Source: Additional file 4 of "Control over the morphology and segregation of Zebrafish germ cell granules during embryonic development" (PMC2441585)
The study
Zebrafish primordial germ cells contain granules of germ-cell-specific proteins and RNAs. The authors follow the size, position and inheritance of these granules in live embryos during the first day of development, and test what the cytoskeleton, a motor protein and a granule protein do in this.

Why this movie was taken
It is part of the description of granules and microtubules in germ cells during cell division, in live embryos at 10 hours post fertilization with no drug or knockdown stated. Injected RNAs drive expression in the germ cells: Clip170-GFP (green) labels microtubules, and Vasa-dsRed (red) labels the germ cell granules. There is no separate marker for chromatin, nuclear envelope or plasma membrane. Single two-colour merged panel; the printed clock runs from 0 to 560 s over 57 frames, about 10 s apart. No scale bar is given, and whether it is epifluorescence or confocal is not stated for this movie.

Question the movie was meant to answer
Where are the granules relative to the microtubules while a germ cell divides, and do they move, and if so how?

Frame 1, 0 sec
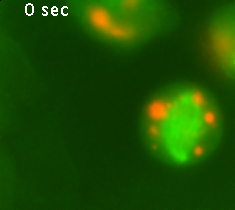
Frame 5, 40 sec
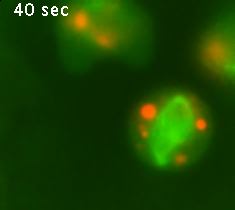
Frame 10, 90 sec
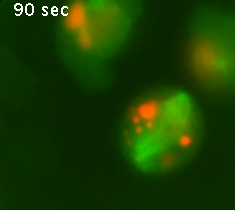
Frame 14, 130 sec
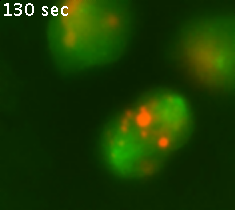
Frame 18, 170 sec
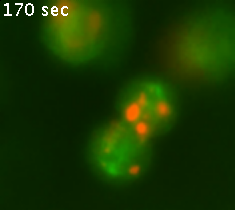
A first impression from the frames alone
One granule appears to keep company with the same spindle pole from metaphase to late cytokinesis. Seen: a medium Vasa-dsRed granule lies just beside one spindle pole at 0 sec. It swings with that pole as the spindle turns, dims at about 90-160 sec without vanishing, and sharpens at 170 sec beside the same pole. It then moves with the displaced polar Clip170-GFP array until about 440 sec. The notes treat the early and late granule separately, but a faint signal seems to link them. Inference: if it is one granule, it may be loosely tethered to the centrosome or its microtubules, whereas the equatorial granules move in with the furrow. That would give two granule behaviours in one cell. Passive trapping in polar cytoplasm remains a simpler possibility.

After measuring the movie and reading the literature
One germ granule stays near one spindle pole
In the one dividing zebrafish germ cell filmed with labelled microtubules, one germ granule stays on the same side as one spindle pole for over seven minutes, but its distance to the pole changes about threefold and the film cannot tell a link to the pole from the cell's contents turning together.

The tests that would decide this, 3D tracking with a centrosome marker and loss of dynein or microtubules, cannot be run on this film. The one suggested test that could be run, constancy of distance, came out against a tether.

A dividing germ cell must share its germ granules between two daughters. In 1 of 1 cell filmed with a microtubule label, one granule lies beside the lower of the two spindle poles at the start and is still near that pole's array at about 440 s. It can be followed through frames 1-45. Its fading in frames 10-17 is blur, with no other red peak nearby, so one granule is very likely.

Its distance to the pole is not fixed: 17-26 px early, up to 27.6 in the middle and down to 9 late, about 1.7-5 um. In frames 1-9 two of two equatorial granules, though farther away, hold their distance to that pole better. All four granules measured turn in the same direction as the spindle. The array then moves towards the granule.

The late swing looks like following: granule and array each turn about 80 degrees. Two reference granules elsewhere in the daughter turn the same way, but less. In matched frames 36-43 the granule turns 58 degrees, the array 65 and the references 24 and 40. The granule's excess, 26 degrees, has a 95% range of -57 to +6 with assumed position errors, so it is not resolved. Against a simple turn of the whole daughter, the line from the bridge to the upper granule hardly turns (+5 degrees), and the reference granules do not move rigidly.

A second granule lies close to the upper pole in frames 1-4, but could not be linked to a later one. The other movie has no pole label.

Passive inheritance with shared turning is the likeliest account; a loose link, or joint movement around the new nucleus, remains open. Seen are the positions; the cause is untested.

The source paper prints this granule, unmarked, in all four panels of Fig. 5D and says some granules colocalize with astral microtubules. It also proposes that granules bind microtubules as centrosomes move to the poles. Germ plasm at spindle poles is known in Drosophila. What is left is one granule's time course. The sighting holds; the tether cannot be judged.

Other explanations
1. Loose tether to, or capture by, the polar microtubules (about 22%). For: similar late turning of granule and array (difference +7 deg, 95% -15 to +32) and closeness in 13 of 13 late frames. Against: about threefold distance change, approach by the array first, and less constant distance than 2 of 2 equatorial granules. Untested: any physical link.
2. Shared movement around the re-forming nucleus, with array and granule both near its surface (about 20%). For: the source paper reports return of granules to the nucleus; centrioles in mammalian cells move along the new envelope, usually towards the bridge; the tiny granule turns by a similar amount. Against: no nuclear marker, and the tiny granule's distance to the array grows from 5 to 12-18 px.
3. Two different granules (about 3%). For: eight blurred frames without z data. Against: only local peak, continuous path.

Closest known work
Nearest: PMC2441585 (source; opened). Same: the same cell and granule in Fig. 5D, and granule-astral microtubule association in general. What is left as new: only the time course of this one granule's distance and angle to the pole, with no mechanism.
PMC3330817 (opened): model that describes Lerit and Gavis 2011 (not opened), dynein-dependent concentration of Drosophila germ plasm at spindle poles. Same: germ plasm near a pole. Differs: here a granule stays about 1.7-5 um away and does not concentrate at the pole.
PMC2893098 (opened): centrioles move along the new nuclear envelope in mammalian cells. Same: a possible match to the displaced array. Differs: no germ granules.
PMC8414583, PMC7957325 (opened): zebrafish germ plasm; no pole-granule tracking in the passages read.
PMC3630083 (abstract only): astral microtubule-actin interaction in cleavage-stage germ plasm.

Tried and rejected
My earlier statement that most of the late swing is the whole daughter turning was too strong and is withdrawn: the lines used share end points with the objects tested, one pair is not rigid (29 to 44 px, fit residual 5.1 px), and the matched-frame test gives roughly half. The opposite reading, a swing specific to the pole, is not established either (95% range includes zero). The jitter sizes, 2 and 3 px, are my assumption.
Shift of granule relative to reference granules in four pair fits: 6-14 px; pole 3-15 px; residuals 1.6-5.1 px.
Automatic tracking lost the blurred granule. The first fit of the lower daughter's edge failed in frames 21-37; the replacement is still uncertain in frames 32-36. The tiny granule was tested as a second follower: it turns like the array but its distance grows from 5 to 12-18 px. Left dots may swap labels. Frame 41 display rescaling (mean green 33 to 57) affects brightness only.

